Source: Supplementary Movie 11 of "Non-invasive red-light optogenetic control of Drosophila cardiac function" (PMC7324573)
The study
The authors express light-sensitive opsins in the Drosophila heart, shine red light (617 nm LED) on intact animals, and film the heart at several developmental stages by optical coherence microscopy (OCM), a label-free method using near-infrared light.

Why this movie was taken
It belongs to a series on early pupae carrying NpHR, an opsin widely used to inhibit neurons (UAS-NpHR; 24B-GAL4, raised on all-trans-retinal). Each heart is recorded for about 60 s: 5 s at rest, then one period of continuous red light, then darkness. The light period differs between movies; here it is 1 s, which is what the printed "1 s" appears to mean (it is not a clock). Top: greyscale OCM cross-section; brightness is back-reflected light, not a fluorescent marker. Scale bars 20 µm. Bottom: plot against time (0-60 s); the black trace, "Dimension-Z (µm)", is apparently heart size in depth, and the red trace apparently the light (on when raised). Playback speed is not stated.

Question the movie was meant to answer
How does the heartbeat behave before, during and after a 1 s red-light exposure?

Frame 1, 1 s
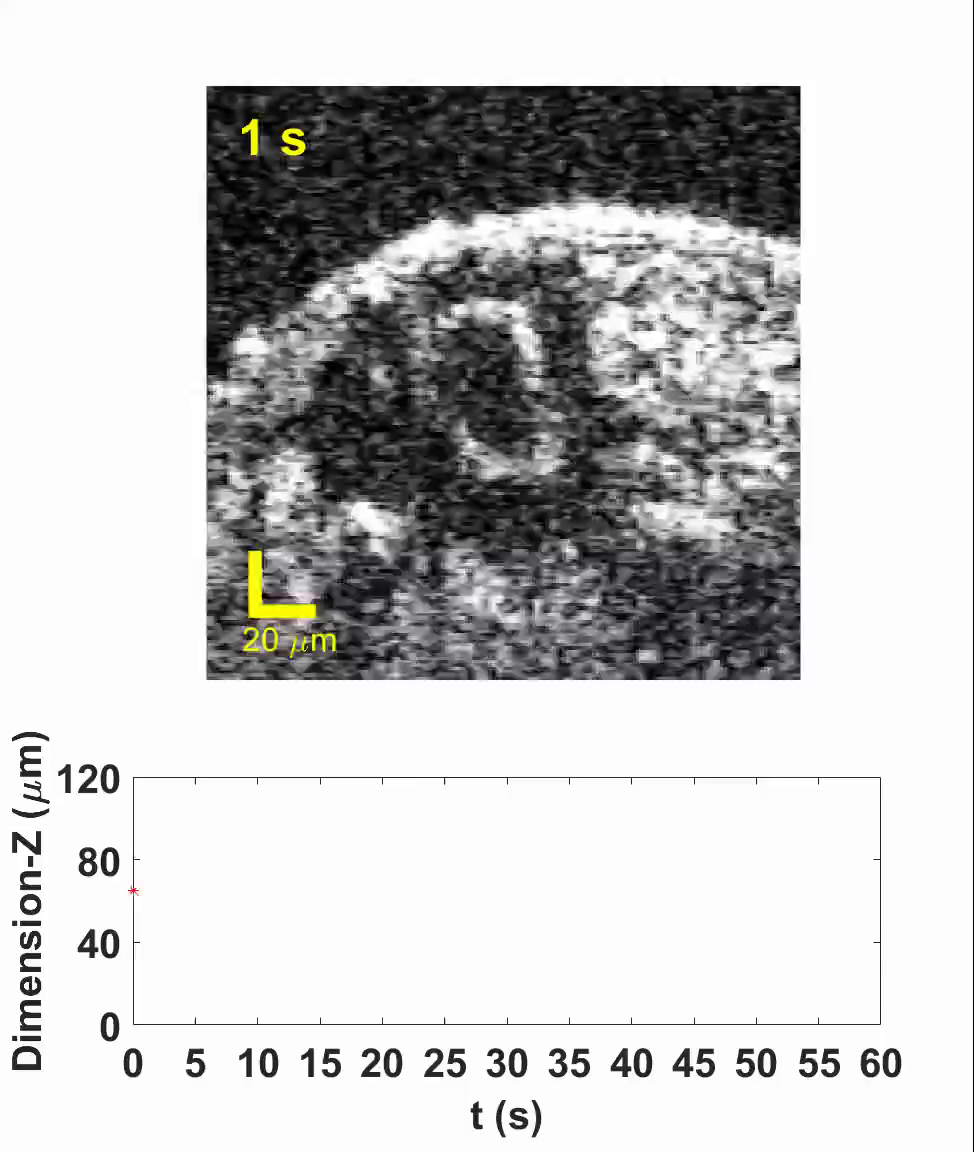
The heart of this early pupa, the dorsal vessel, is a muscular tube just beneath the dorsal cuticle, seen here in cross-section as a reflective wall around a dark lumen. The dark interior fits hemolymph, which scatters little light, and the strongly scattering tissue beside the tube is probably fat body. In Drosophila the heartbeat is myogenic: cardiomyocytes depolarise rhythmically, calcium enters and drives contraction, and the tube narrows to push hemolymph forward. It then reopens, helped by its elastic attachments.

The 24B-GAL4 driver directs NpHR to mesoderm and muscle, including the heart but also body-wall muscle. With retinal bound, this light-driven pump moves chloride into the cell and should hyperpolarise cardiomyocytes, holding them below the threshold for firing. In larvae with the same driver and a related pump, light stopped the heart and hyperpolarised body-wall muscle (PMC6789470). The experiment asks whether a single second of pumping is enough to interrupt the rhythm, and how quickly pacing returns once the pump stops.

The recording is at time zero, in the 5 s rest period before the light. The wall forms a compact ring roughly 55 µm deep by the scale bar, held away from the cuticle and the fat body by a dark gap that is probably pericardial hemolymph. That looks like a contracted heart, although the plot's first point, near 65 µm, is higher than the ring suggests and one frame cannot show the beat.

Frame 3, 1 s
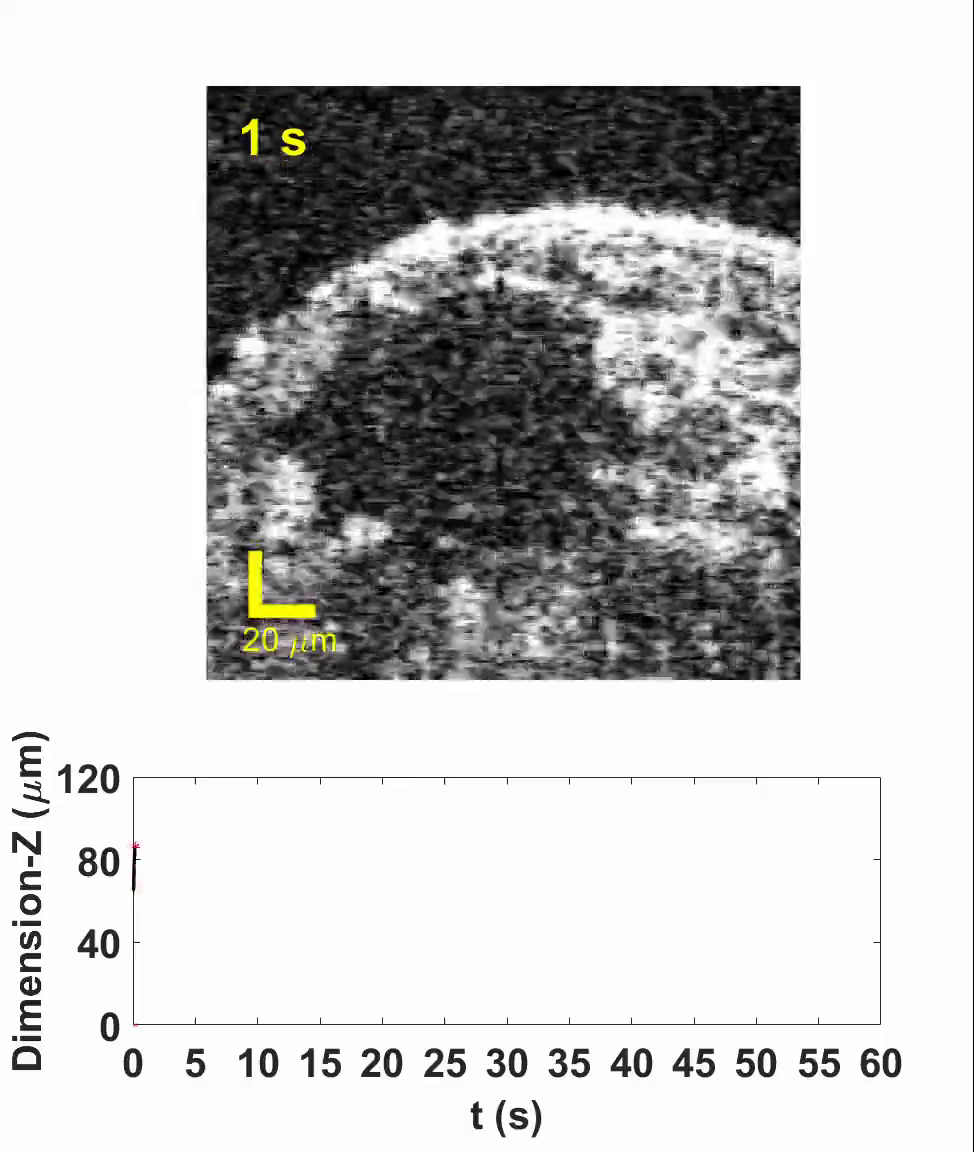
The heart relaxes and refills. Its cross-section widens from a compact ring into a large open chamber, and the plotted depth climbs from about 65 to nearly 87 µm within about 0.2 s. The change of shape is larger than that rise implies, so the plot's first point probably overstates the contracted ring, and the dark gap that surrounded it was probably pericardial hemolymph.

The wall now lies close under the dorsal cuticle and against the neighbouring tissue, and appears thinner and harder to trace, as expected of a stretched muscular tube. The cuticle barely moves, which argues against whole-body motion. Underneath, cardiomyocytes are probably clearing calcium through SERCA and releasing cross-bridges, while elastic recoil and the alary muscles pull the tube open and hemolymph enters.

The light is still off, so this expansion belongs to the resting beat and cannot be attributed to NpHR.

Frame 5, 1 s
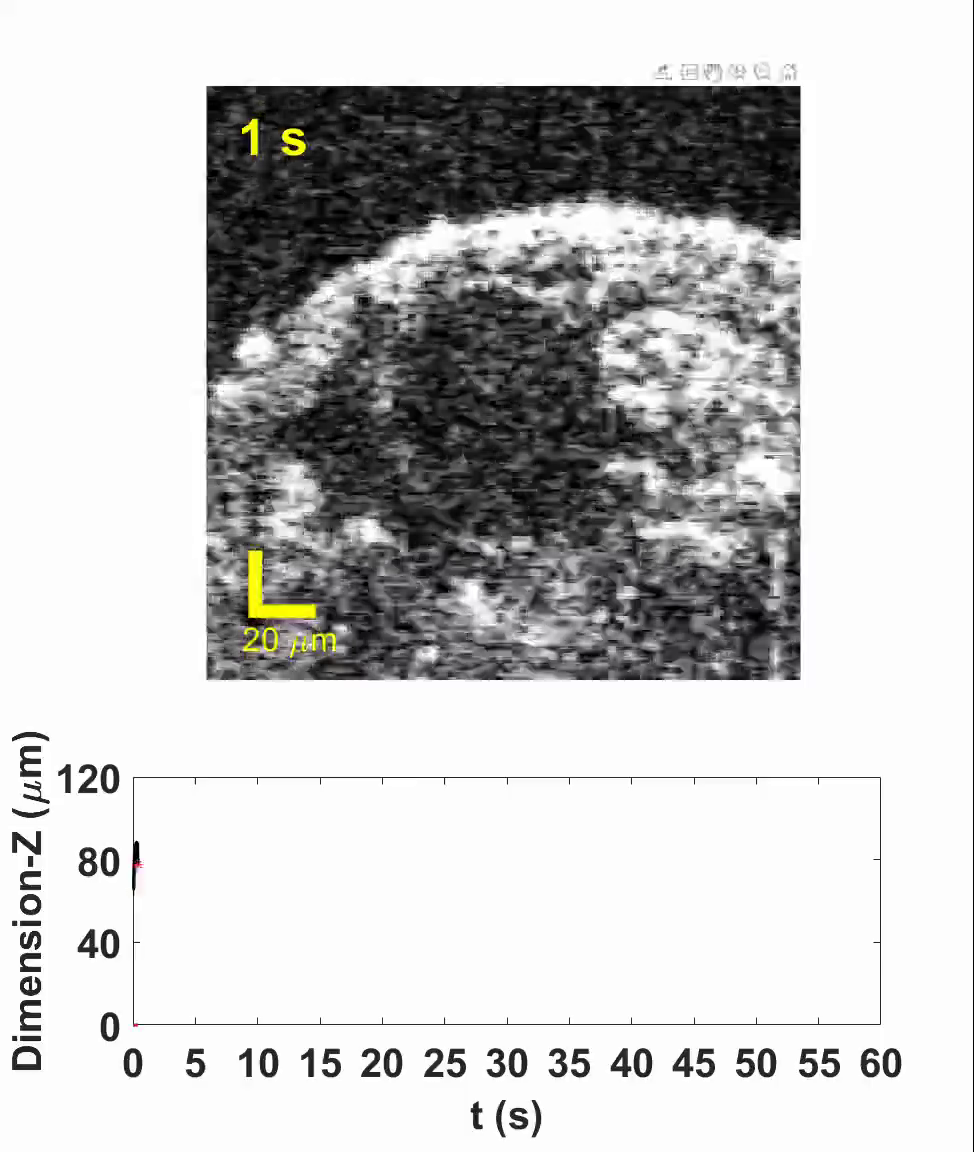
The heart has passed its fullest point and is beginning to contract. Its plotted depth peaks near 88 µm and falls to about 78 µm within roughly 0.2 s, only a small part of the range between a full chamber and a compact ring, so systole is probably just under way. The wall farther from the large fat-body mass reappears as a faint grey band drawn in toward the lumen, and a darker gap opens outside it. That supports reading the outer dark space as pericardial hemolymph, which would fill the room the shrinking tube gives up.

Underneath, cardiomyocytes have probably depolarised, letting calcium in through voltage-gated channels and triggering more release from the sarcoplasmic reticulum. Circular myofibrils then shorten, squeezing hemolymph along the tube, out of this plane. The neighbouring fat-body lobe looks rounder, perhaps because the heart presses on it less.

The light is still off, so filling followed by contraction shows spontaneous beating; one partial cycle cannot give a rate.

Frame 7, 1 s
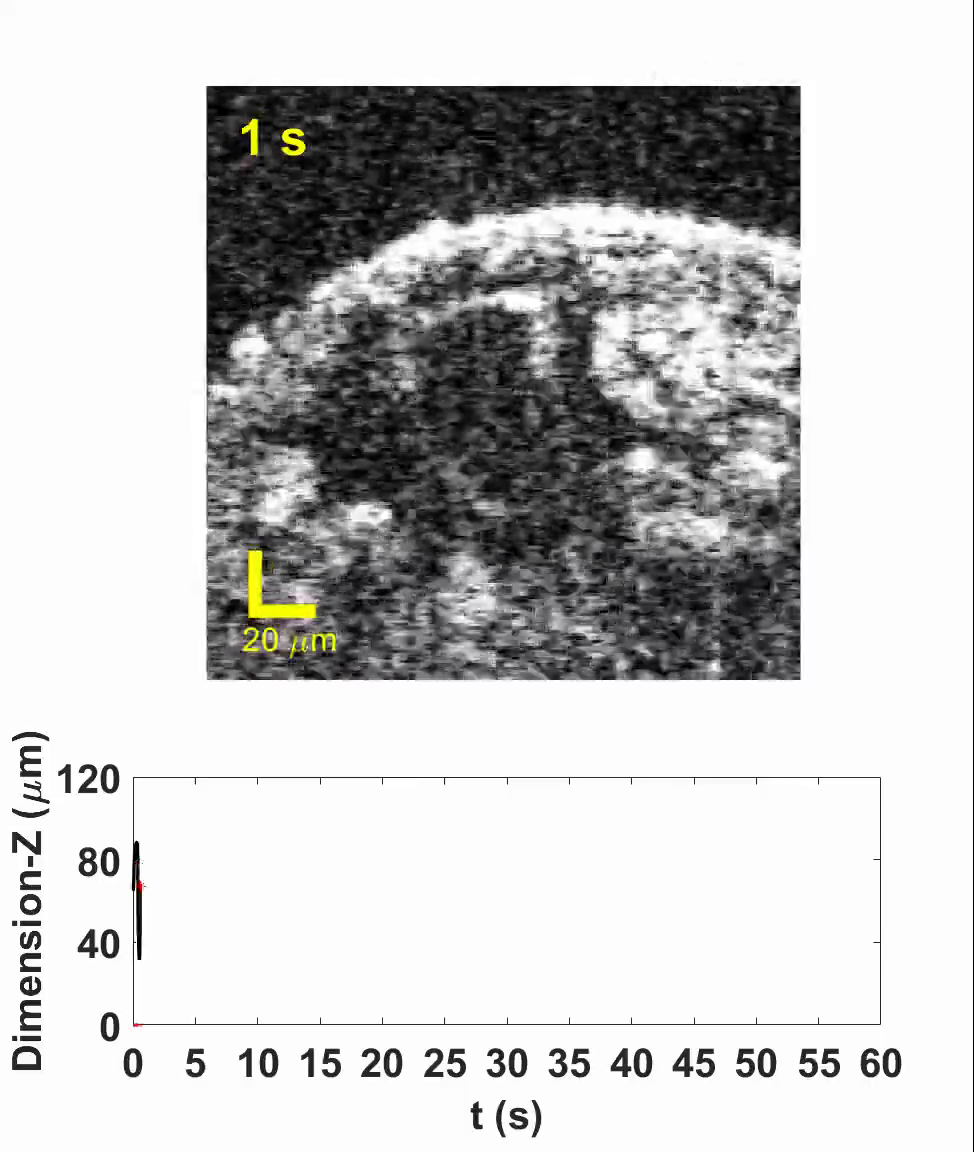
The heart has finished its contraction and is already refilling. Between the two frames its plotted depth plunges to about 32 µm and rebounds to roughly 67 µm, so by the plot the full squeeze removes nearly two thirds of the peak depth. The present state is therefore partway through relaxation. The reflective wall is visible again as an arch set off from the cuticle, with a dark gap between it and the fat body that the expanding tube has yet to close.

The tube is already wider than the compact ring at time zero, which was the contracted heart. From that contraction to this one takes about 0.45 s, which suggests a beat near 2 per second, but one cycle is a weak estimate.

Calcium reuptake is probably ending cross-bridge cycling while elastic recoil and the alary muscles reopen the tube. The light is still off, so this deep stroke and quick refill are the baseline for judging NpHR's effect.

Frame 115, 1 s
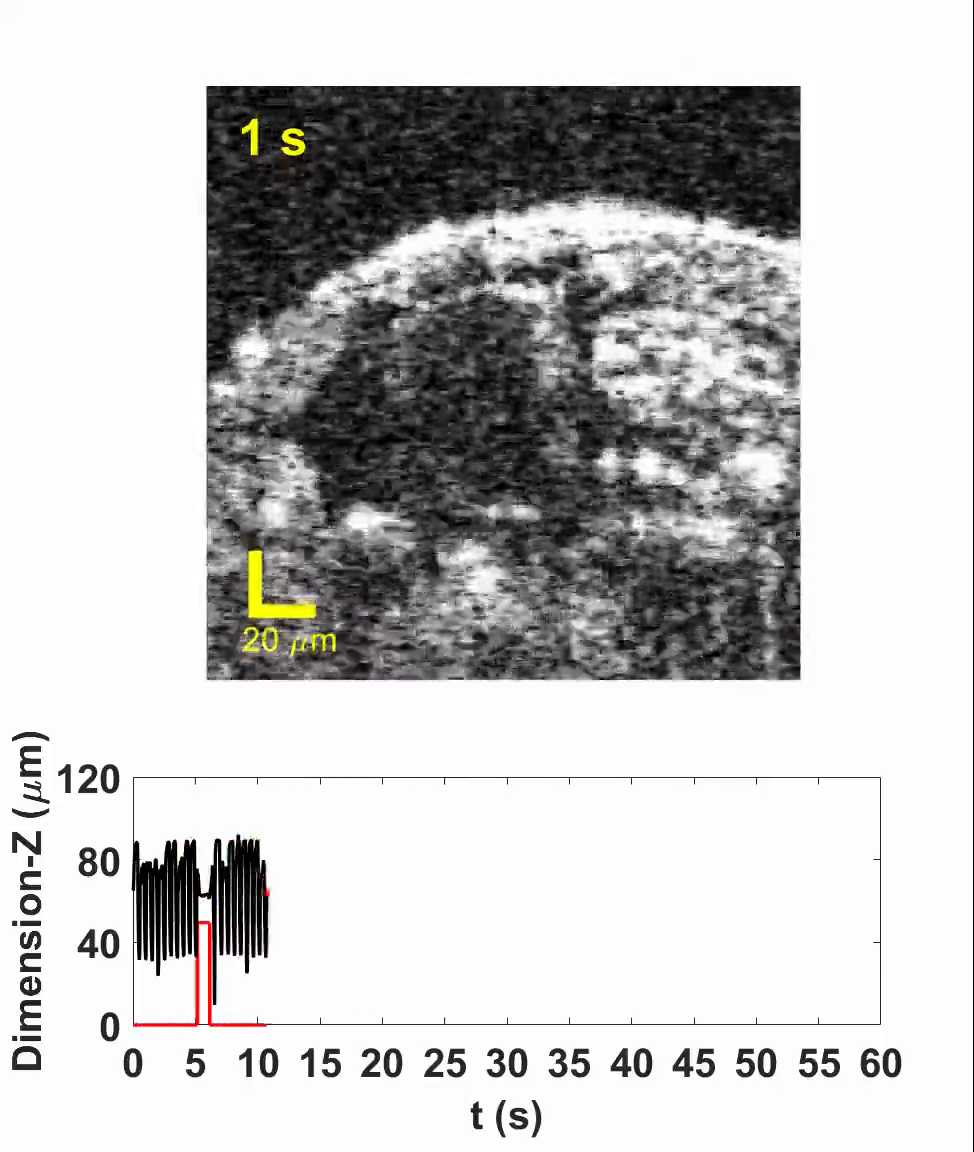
The heart stopped beating for the 1 s light pulse and then restarted. It beats about twice per second at rest; a last contraction falls just before the light, and within about 0.3 s of light-on, near 5.1 s, the depth settles at about 63 µm and stays flat. The arrested heart is relaxed: it remains a large open chamber, about as wide as a beating heart at full diastole, but its ventral wall has lifted so the tube is flattened. This fits NpHR pumping chloride into cardiomyocytes and holding them below firing threshold. This recording has no light-only control, but in larvae light stopped hearts with a related pump and did not change heart rate in undriven parental lines (PMC6789470).

The neighbours move too. Through the light the fat body draws away from the cuticle, shrinks in this plane and leaves a dark gap, and it returns within about 1.3 s of darkness. The cuticle stays put. Because 24B also drives muscle outside the heart, body-wall and perhaps alary muscles probably lose tone as well, slackening the tissue or sliding it through the plane.

At light-off the tube deepens from 63 to about 77 µm before it contracts, so it does not need a beat to stretch it; returning muscle tone could pull it open. The first contraction comes 0.3-0.4 s after light-off, and beats at about two per second follow, with the heart refilling again at 10.7 s. That first stroke plunges to a plotted 10 µm. A rebound after hyperpolarisation is possible, but the next cross-section shows an ordinary contracted ring, so the exact depth may be a wall-tracking error.

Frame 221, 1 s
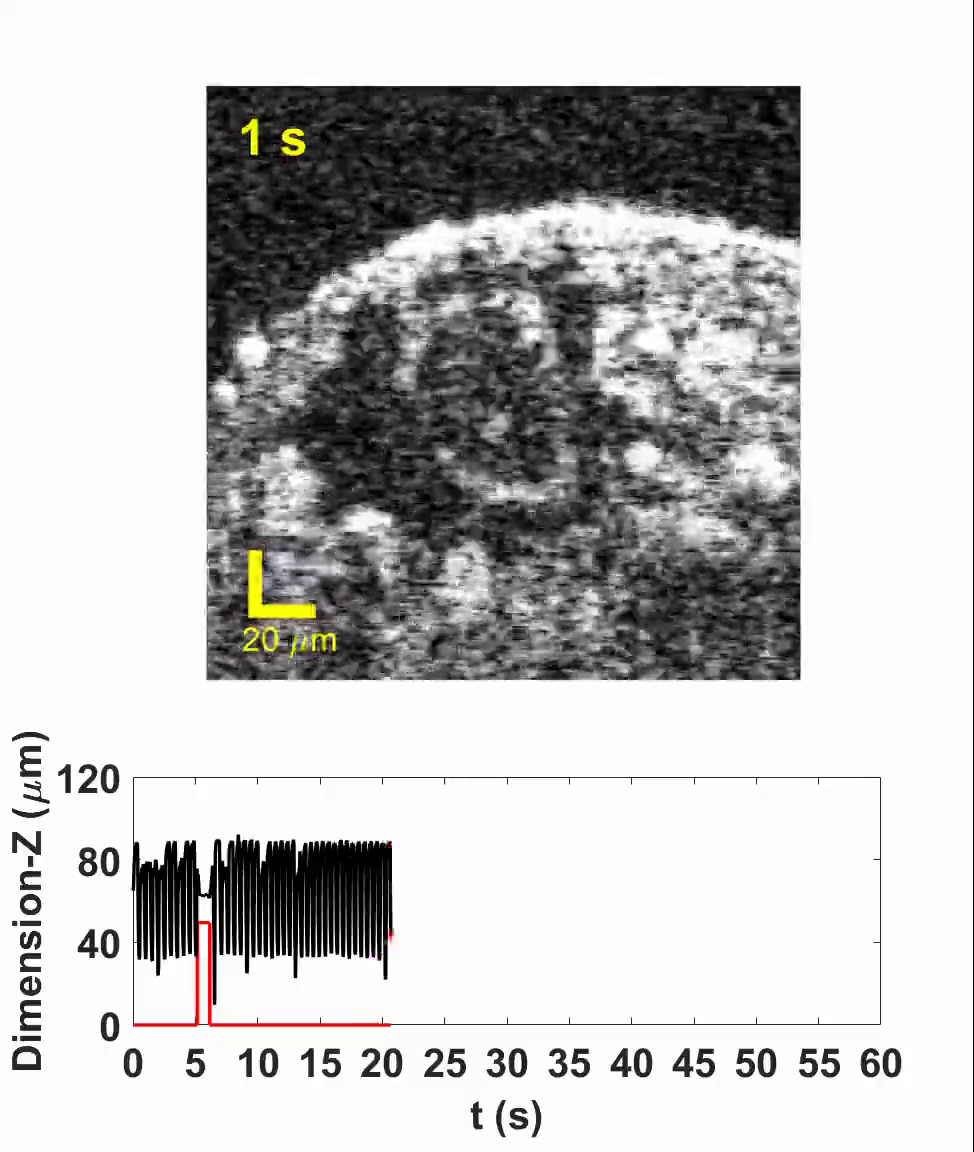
The heart keeps beating without another pause through the ten seconds since the last note, at about two beats per second in darkness, so the 1 s pulse left no lasting arrest. This fits chloride pumping ending with the light and pacemaker depolarisation resuming, with no sign here that any chloride left behind in the cells disturbs the rhythm.

Filling has become more even. Before the light many beats filled only to 75-80 µm; after one shallow filling near 13 s, nearly all reach about 88 µm, while the usual trough stays near 33 µm. Steadier diastolic intervals could explain this, but without a control it cannot be credited to the pulse.

The current frame catches the heart mid-contraction, at about 44 µm, its wall a compact ring again separated from the fat body.

Isolated deeper troughs of 22-25 µm occur before the light and long after it, which weakens my rebound explanation for the first recovery stroke, although that 10 µm point remains the deepest.

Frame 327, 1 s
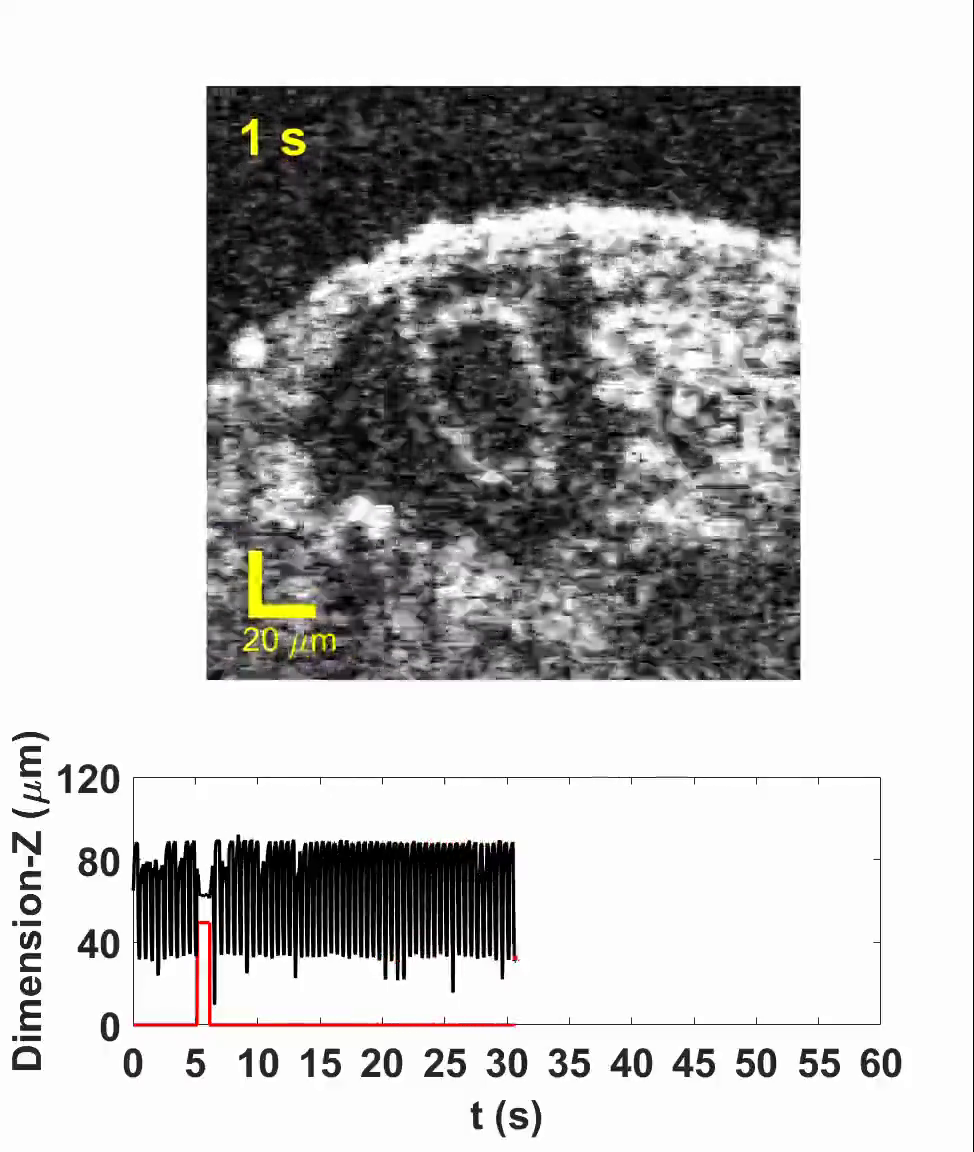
The heart keeps its rhythm through another ten seconds of darkness, at about two beats per second, with most fillings still near 88 µm. A second of NpHR activation has thus left no delayed pause or slowing some 24 s after light-off, as expected if pacemaking and calcium cycling recovered fully.

Near 28 s a few beats have an irregular diastole, with the depth lower between near-full peaks, before even filling returns. A small delay in pacemaker firing could let the stretched wall settle toward its passive size, but uneven filling would look similar.

The current frame catches the heart near end-systole, a compact ring surrounded by pericardial space. The cardiomyocytes close it somewhat more from side to side than in depth, leaving a tall, narrow but open lumen. By the scale bar it remains about 45 µm deep against the plotted 32 µm, so my estimate of a nearly two-thirds squeeze may be too large.

New isolated troughs, several near 22 µm and one near 16 µm, lie far from the pulse. Deep plotted strokes therefore occur without any preceding arrest, so depth alone cannot show that the first recovery stroke was a post-inhibitory rebound.

